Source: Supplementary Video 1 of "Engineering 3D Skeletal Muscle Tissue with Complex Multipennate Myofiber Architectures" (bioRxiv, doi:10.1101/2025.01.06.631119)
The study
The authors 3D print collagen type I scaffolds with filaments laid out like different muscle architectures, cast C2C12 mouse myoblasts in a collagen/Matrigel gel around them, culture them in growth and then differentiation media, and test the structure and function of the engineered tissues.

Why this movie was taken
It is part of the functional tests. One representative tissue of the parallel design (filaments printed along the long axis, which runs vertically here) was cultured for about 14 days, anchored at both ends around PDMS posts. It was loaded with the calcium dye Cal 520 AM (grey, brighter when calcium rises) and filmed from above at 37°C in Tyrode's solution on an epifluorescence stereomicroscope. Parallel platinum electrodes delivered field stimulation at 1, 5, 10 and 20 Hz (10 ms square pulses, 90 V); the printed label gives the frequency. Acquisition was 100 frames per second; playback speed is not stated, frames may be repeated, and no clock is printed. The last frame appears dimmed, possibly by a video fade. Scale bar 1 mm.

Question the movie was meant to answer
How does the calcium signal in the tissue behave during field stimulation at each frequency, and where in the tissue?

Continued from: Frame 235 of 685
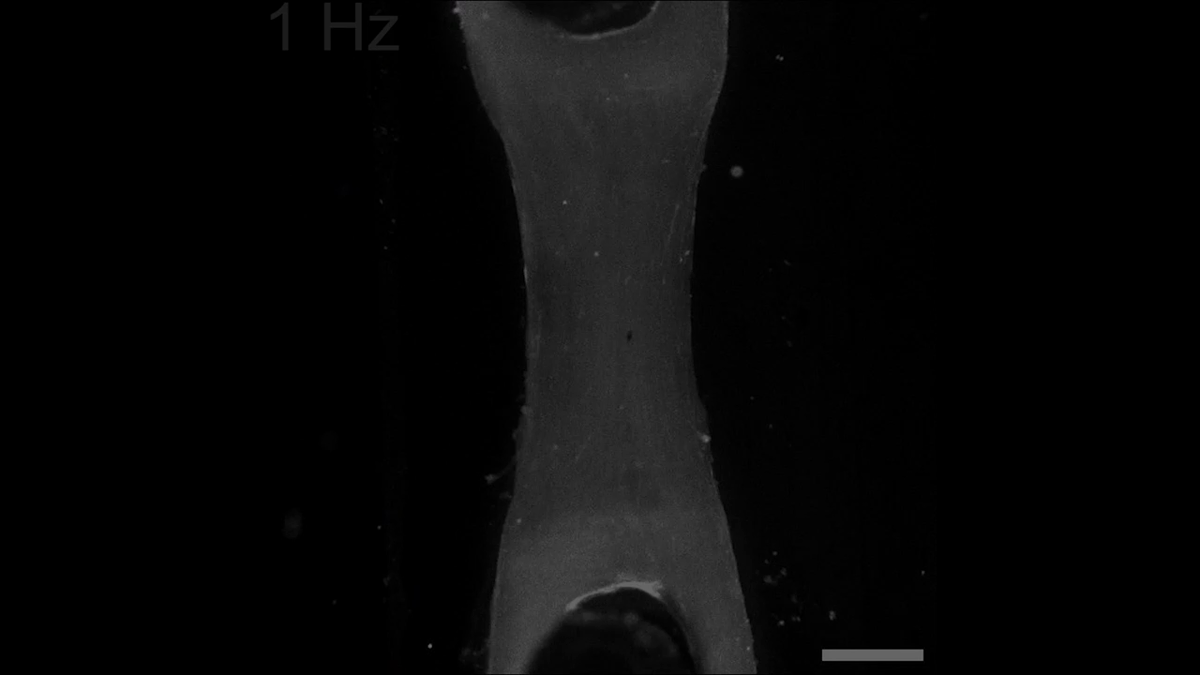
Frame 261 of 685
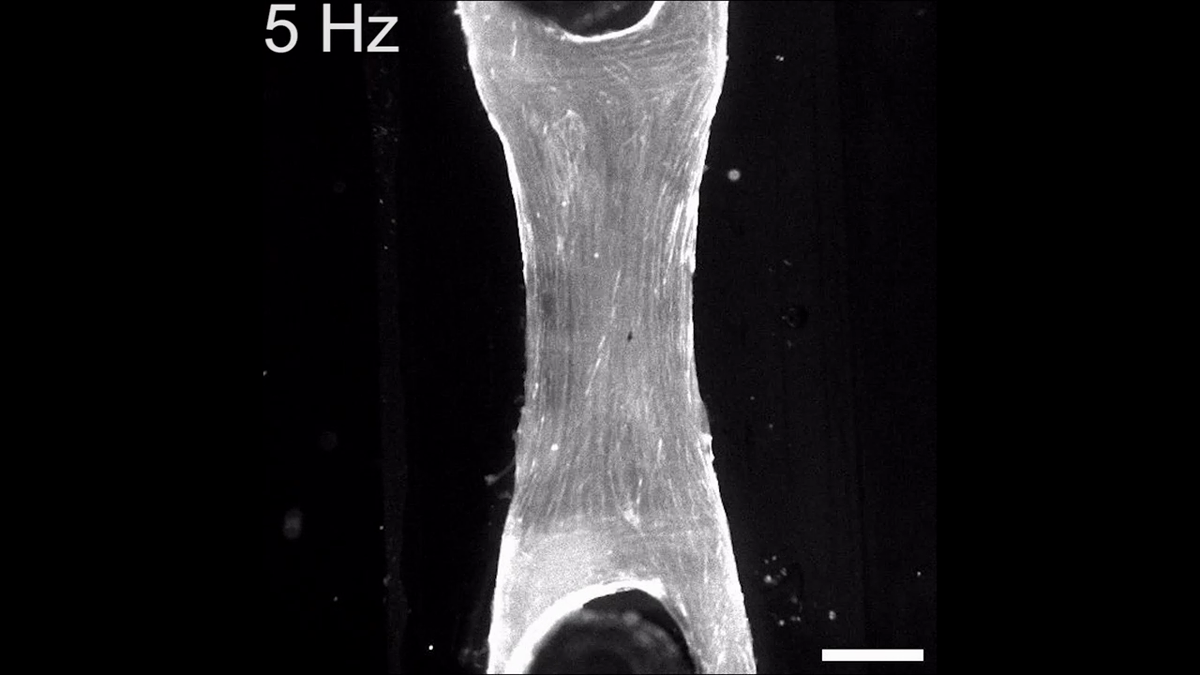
The myotubes now respond to 5 Hz pacing, and their first releases summate. The strap is quiet as the 5 Hz recording fades in, then fires from post to post between two neighbouring moments. Five frames later the shaft still keeps about two thirds of its Cal 520 rise, whereas at 1 Hz most of the rise was gone by then. A new rise follows about six frames after the first, as expected for 5 Hz if playback timing is unchanged, and the signal is high again now. The new release therefore adds to uncleared calcium: partial summation rather than full fusion.

Before the train only a few cells act: a spindle-shaped myotube beside one upper margin, the rim of myotubes around the lower post and the branched cell each light alone and fade. The upper-shaft bundle stays quiet for some 18 frames, about two of its cycles in the 1 Hz recording, so its flares there may have depended on preceding pulses.

The branched cell is dark again just before the onset, then lights, dims and relights with the tissue, strengthening the case for field recruitment. The strap's landmarks match the last "1 Hz" frame, supporting a cut.

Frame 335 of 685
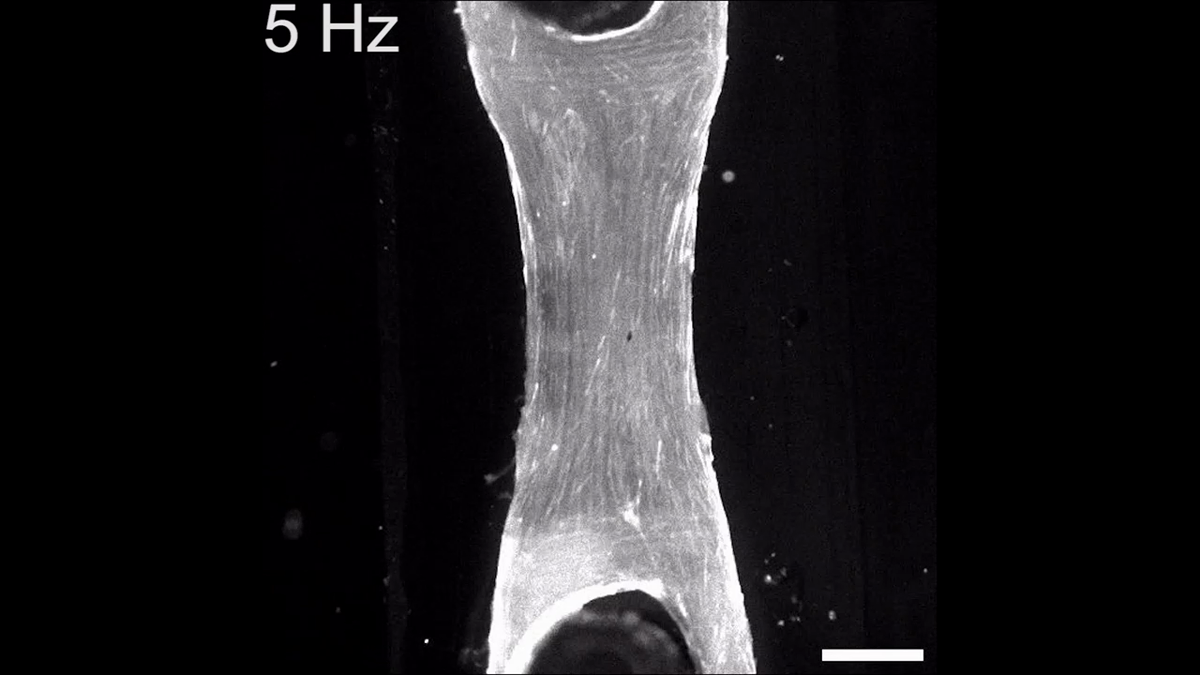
The myotubes follow the 5 Hz train pulse by pulse. Cal 520 rises and falls across the whole strap about every 6.3 movie frames, close to the six expected, without a missed pulse or a pause. Each transient reaches a similar height, so release shows no clear build-up or loss.

What changes is the low between pulses. After the first two releases the shaft keeps about two thirds of its rise, but from the third onward it keeps only about 15–40%. SERCA therefore comes to clear most, but not all, of each load before the next arrives, and the early summation is transient. Faster uptake or smaller and shorter releases after the first pulses could both do this; the stable peaks do not decide between them.

The branched cell near the lower post and the upper-shaft bundle now rise and fall with the tissue. Frequent pulses probably override or mask their own rhythms. Margin bundles remain strongest. Landmarks on the margin sit about 5 to 15 µm outside their resting position and swing with the pulses, probably unfused twitches of the anchored strap, though edge brightening may add to the shift.

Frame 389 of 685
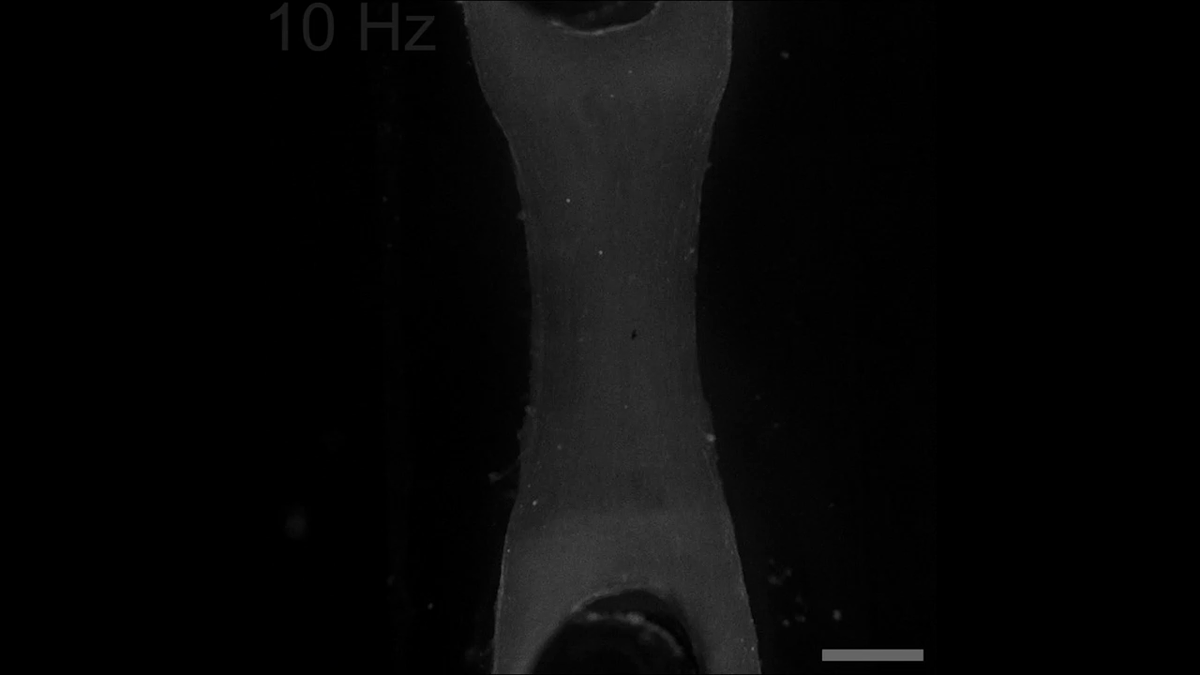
The myotubes keep firing together through the rest of the 5 Hz recording, one transient about every 6.3 movie frames, with calcium swinging up and down rather than fusing into a plateau. Cal 520 peaks at a similar height each time across the strap and falls between pulses to roughly 15–40% of its rise in the shaft, with some signal also retained in the margin bundles. SERCA therefore clears most of each release, but recovery stays incomplete. The swings are still visible as the picture starts to dim, so pacing continues into the fade.

The branched cell near the lower post rises and fades with its neighbours. Internal shaft landmarks hold nearly still, so any shortening against the posts remains very small.

The 10 Hz recording is now fading in. Even allowing for the dimming, the fine myotubes, branched cell and bright margin bundles barely stand out, so the tissue is probably near rest before its response begins.

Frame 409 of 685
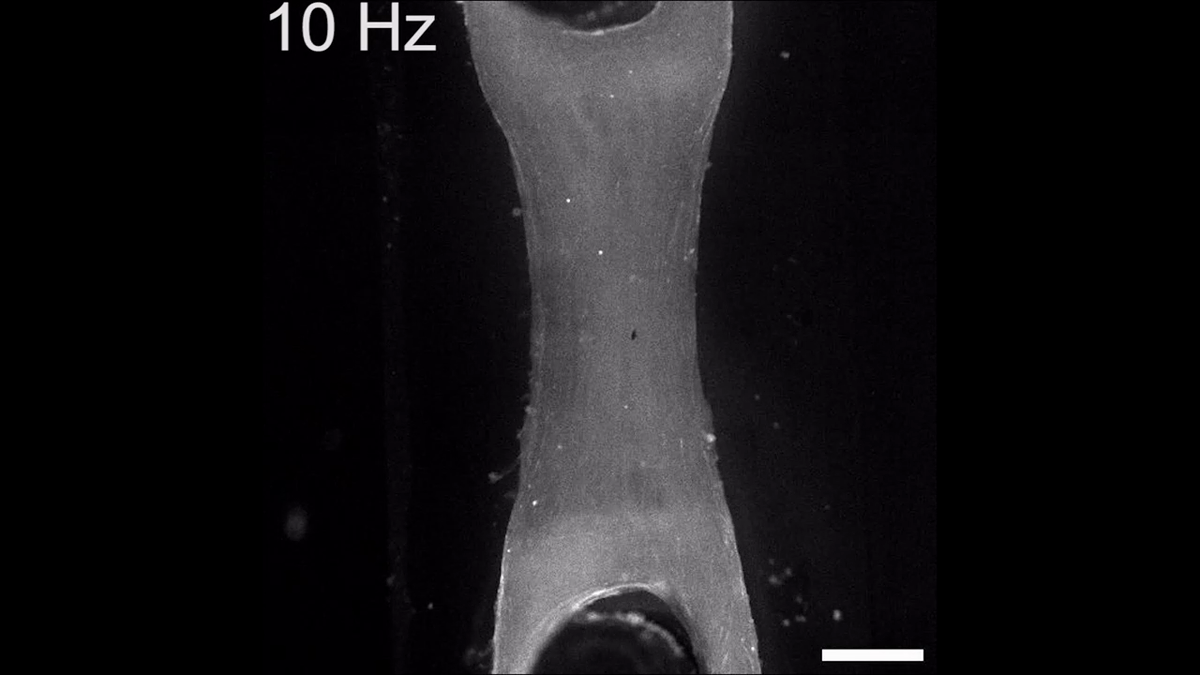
The myotubes are still resting as the 10 Hz recording comes up to full brightness, so the field train has probably not started. Most of the apparent Cal 520 rise follows the fade-in of the label, and the shaft then holds a low, even signal. At the earlier playback timing, 10 Hz pulses should arrive about every three movie frames, yet no post-to-post rise appears over the 20 frames here.

The clear change is local: in the last three frames, myotubes curving around the lower post light up as a thin arc while the shaft stays near baseline. Because a field pulse has recruited the whole strap at once, this is probably spontaneous release by a few connected or coupled cells, although the first responders to a train just starting cannot be excluded. Margin bundles flicker only faintly.

The broad brightness at both ends persists at rest, so it probably reflects tissue thickness, cell density or dye rather than activity. The strap shows no shortening.

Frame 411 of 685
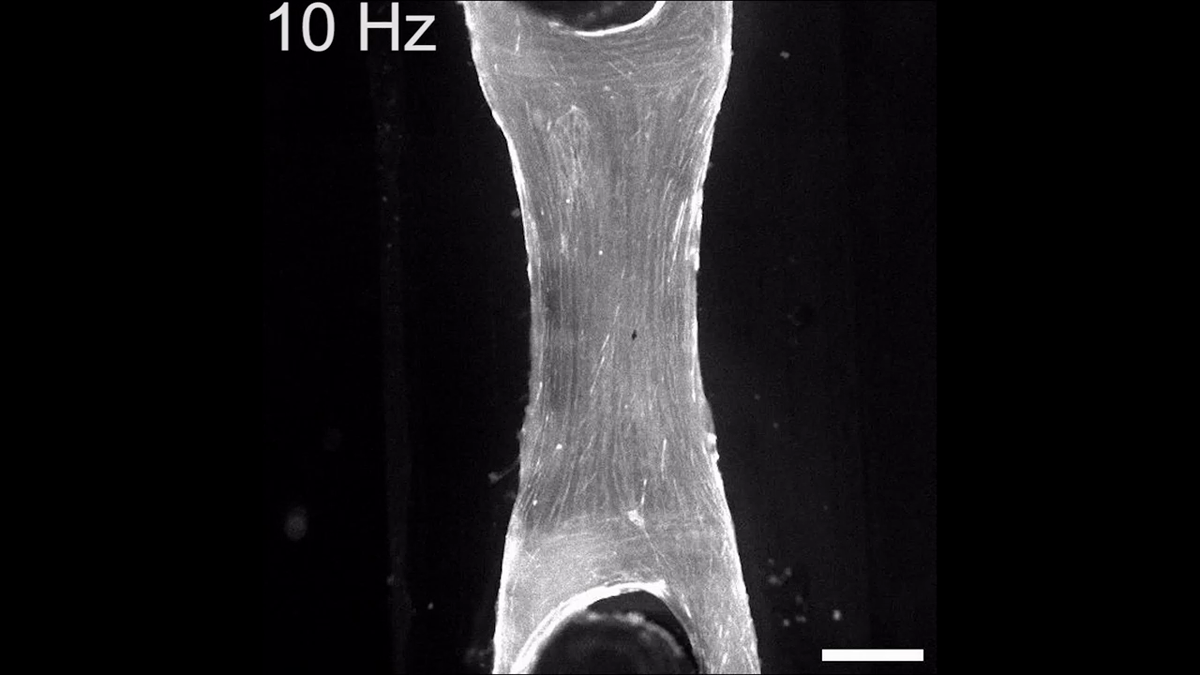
The myotubes now answer the 10 Hz train: Cal 520 jumps from near rest to high along the whole strap within two movie frames. At the earlier playback estimate that is about 67 ms, shorter than one 100 ms stimulus period, so this is probably near-synchronous sarcoplasmic reticulum release to the first pulse. Whether later releases pile up before SERCA clears them cannot yet be judged.

The pattern of responders carries over from 1 and 5 Hz. Margin bundles dominate, the upper-shaft bundle and oblique mid-shaft myotubes stand out, and crosswise myotubes near the upper post respond too. The branched cell near the lower post goes from indistinct to lit with its processes, again consistent with field recruitment.

The arc around the lower post, already lit, brightens further. The same rim lit by itself before the 5 Hz train, so its head start here is probably spontaneous release, although early recruitment cannot be excluded. Landmarks on the margin have moved outward by only about 10 µm, and force would normally lag calcium.

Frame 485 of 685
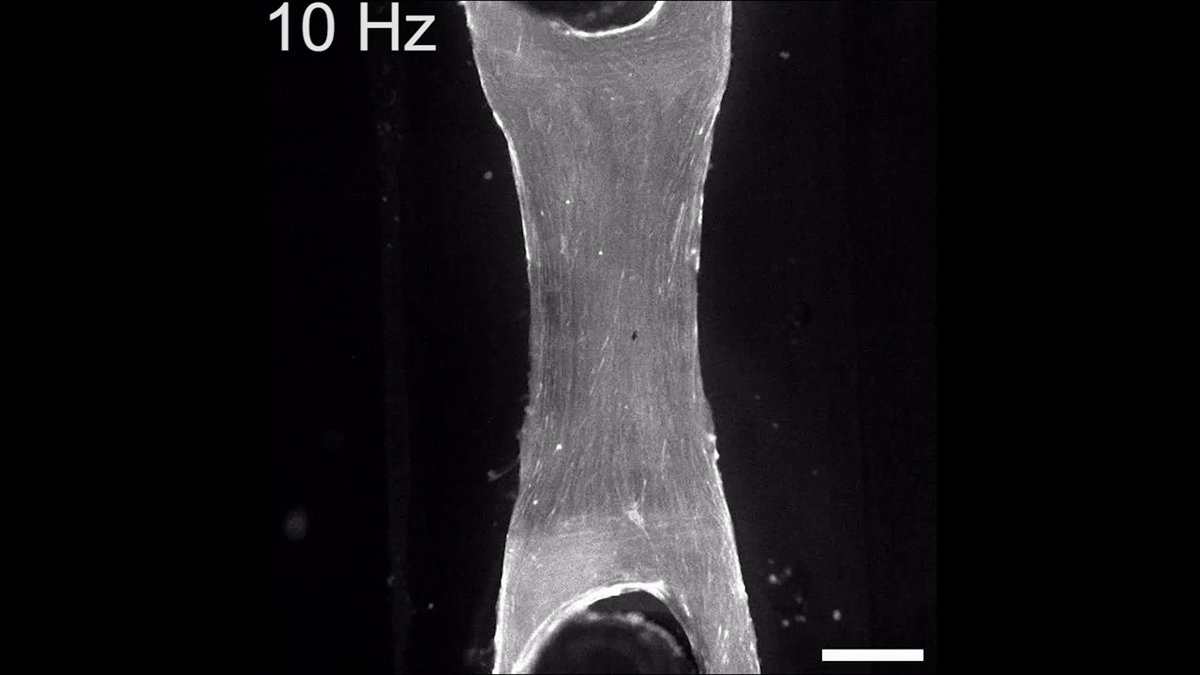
The myotubes keep cytosolic calcium raised during the 10 Hz train, but it is not fused: a ripple rides on the raised level and deepens. For about 25 movie frames after the onset Cal 520 stays within about a tenth of its peak from post to post. It then swings more and more, and by now the shaft falls at each low to roughly half of its early rise while the peaks have lost about a fifth. The timing fits one release about every three frames, as expected at 10 Hz. None of the lows reaches rest, so release still resumes before SERCA clears the last load.

The present moment is one of these lows, which is why the upper-shaft bundle, branched cell and crosswise myotubes near the upper post look dim; at the peak just before they stood out more. The real change is the slow loss of summation. In mouse muscle fibres release declines from pulse to pulse during a train, attributed to store depletion or inactivated release channels (PMC10163276), and that may occur here; faster uptake is another possibility. Margin landmarks stay about 20 µm outside their resting position, a small sustained bulge.

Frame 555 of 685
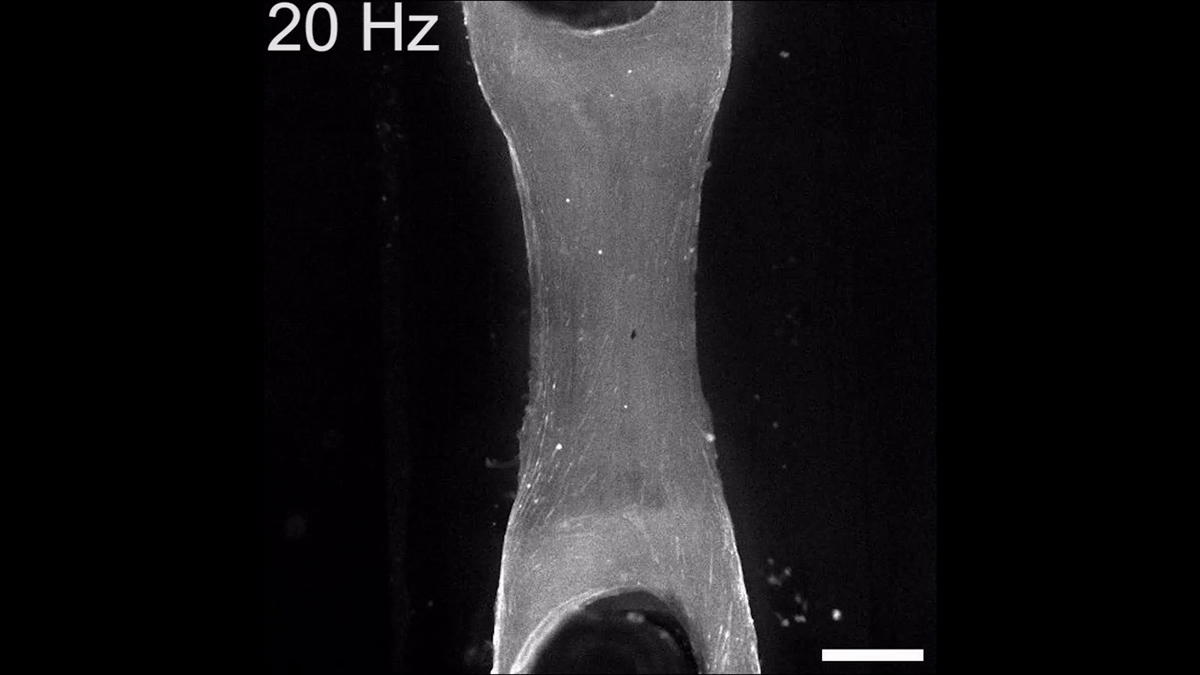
The myotubes keep responding to the end of the 10 Hz recording, with calcium rippling on a raised level. Cal 520 alternates across the whole strap between peaks about four fifths as high as at the onset and lows near half that onset level. The upper-shaft bundle, branched cell and crosswise myotubes near the upper post brighten and dim with the ripple rather than recovering from a lasting sag. Peak height is now steady, so release continues at a reduced but stable size, which argues against progressive failure. As that recording fades out, active myotubes still stand out against the shaft, so the dimming does not show clearance.

The 20 Hz recording opens with the tissue near rest. At full brightness the shaft is low and even, the branched cell is barely visible, and the intense rim around the lower post has dimmed, showing that much of that rim's signal was activity. Some myotubes along one lower margin stand out and stay lit without flickering, so their resting calcium or dye content may be high, or they may be firing spontaneously. The train has probably not started. Shaft landmarks show no clear shortening.

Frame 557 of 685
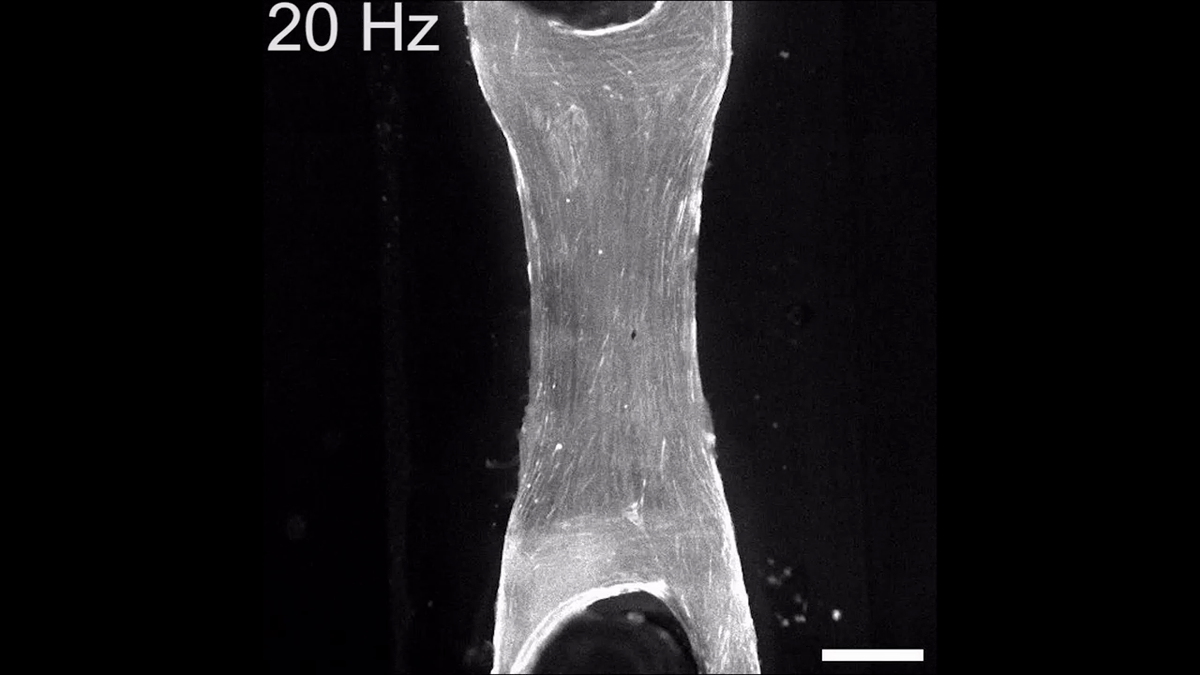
The myotubes now answer the 20 Hz train. Cal 520 jumps from near rest to high from post to post within one movie frame and remains high one frame later. At the earlier estimate of about 33 ms per frame, that first jump is shorter than the 50 ms between pulses, so one pulse probably triggered near-synchronous sarcoplasmic reticulum release. A second pulse may already have arrived, but whether calcium will fuse into a plateau cannot yet be judged.

The responders are those seen at lower rates: margin bundles, the upper-shaft bundle, oblique and crosswise myotubes, and the branched cell with its processes. Myotubes already lit along one lower margin gain little, perhaps because their calcium was already raised.

The rim around the lower post lights in the same frame as the shaft. Without the head start seen at 10 Hz, this supports reading that earlier arc as spontaneous firing rather than early recruitment. Shaft landmarks hold still, though force would lag calcium.

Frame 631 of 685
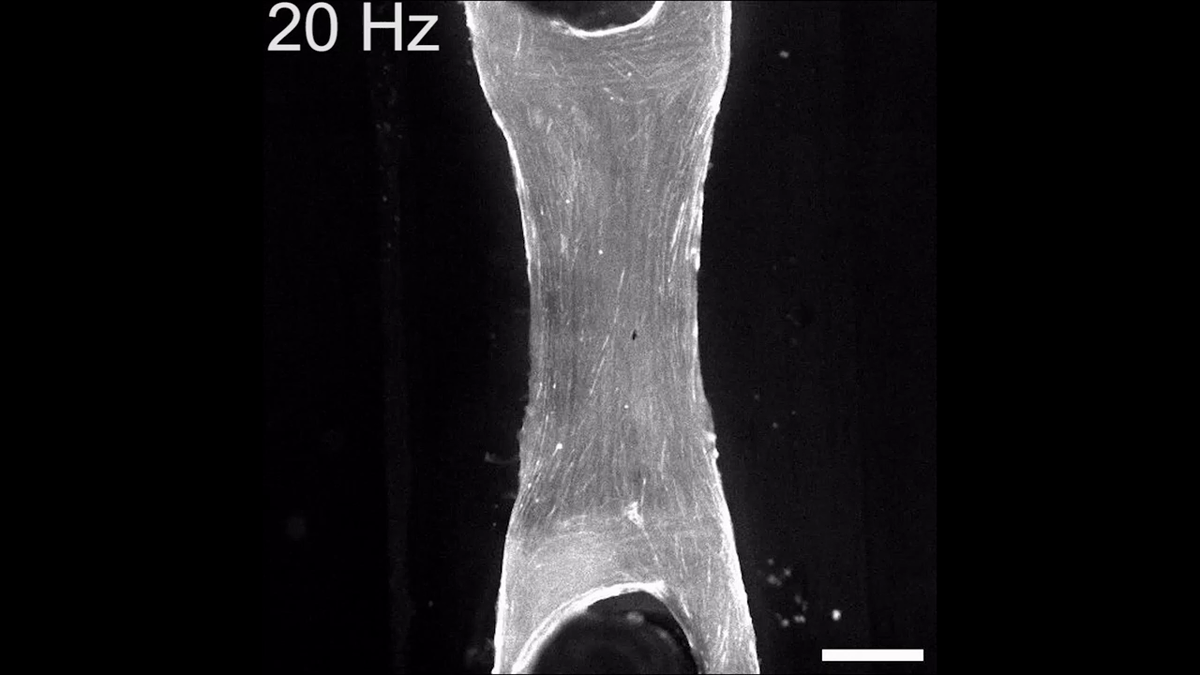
The myotubes hold cytosolic calcium high during the 20 Hz train, the closest approach yet to a fused, tetanus-like plateau. Cal 520 reaches its maximum within about seven movie frames of the onset, above the first jump, as expected when further releases add to the first. It then declines smoothly, and by now the shaft has lost about 30% of its rise. Any ripple at the pulse rate is small, about a tenth of the rise, so release recurs before SERCA can clear the previous load.

The decline is uneven: the shaft and upper-shaft bundle each lose about a third and the upper margin bundles about a quarter, while the branched cell keeps its contrast. Bleaching can explain little of it, because the resting signal barely fell over the whole 1 Hz recording. Smaller releases fit better; in mouse muscle fibres release declines during trains, attributed to store depletion or inactivated release channels (PMC10163276). Partial action-potential failure is also possible.

Landmarks on one margin move outward by about 20 µm at the onset and stay there, probably a small sustained bulge as the strap contracts against its posts. Most internal landmarks hold nearly still.

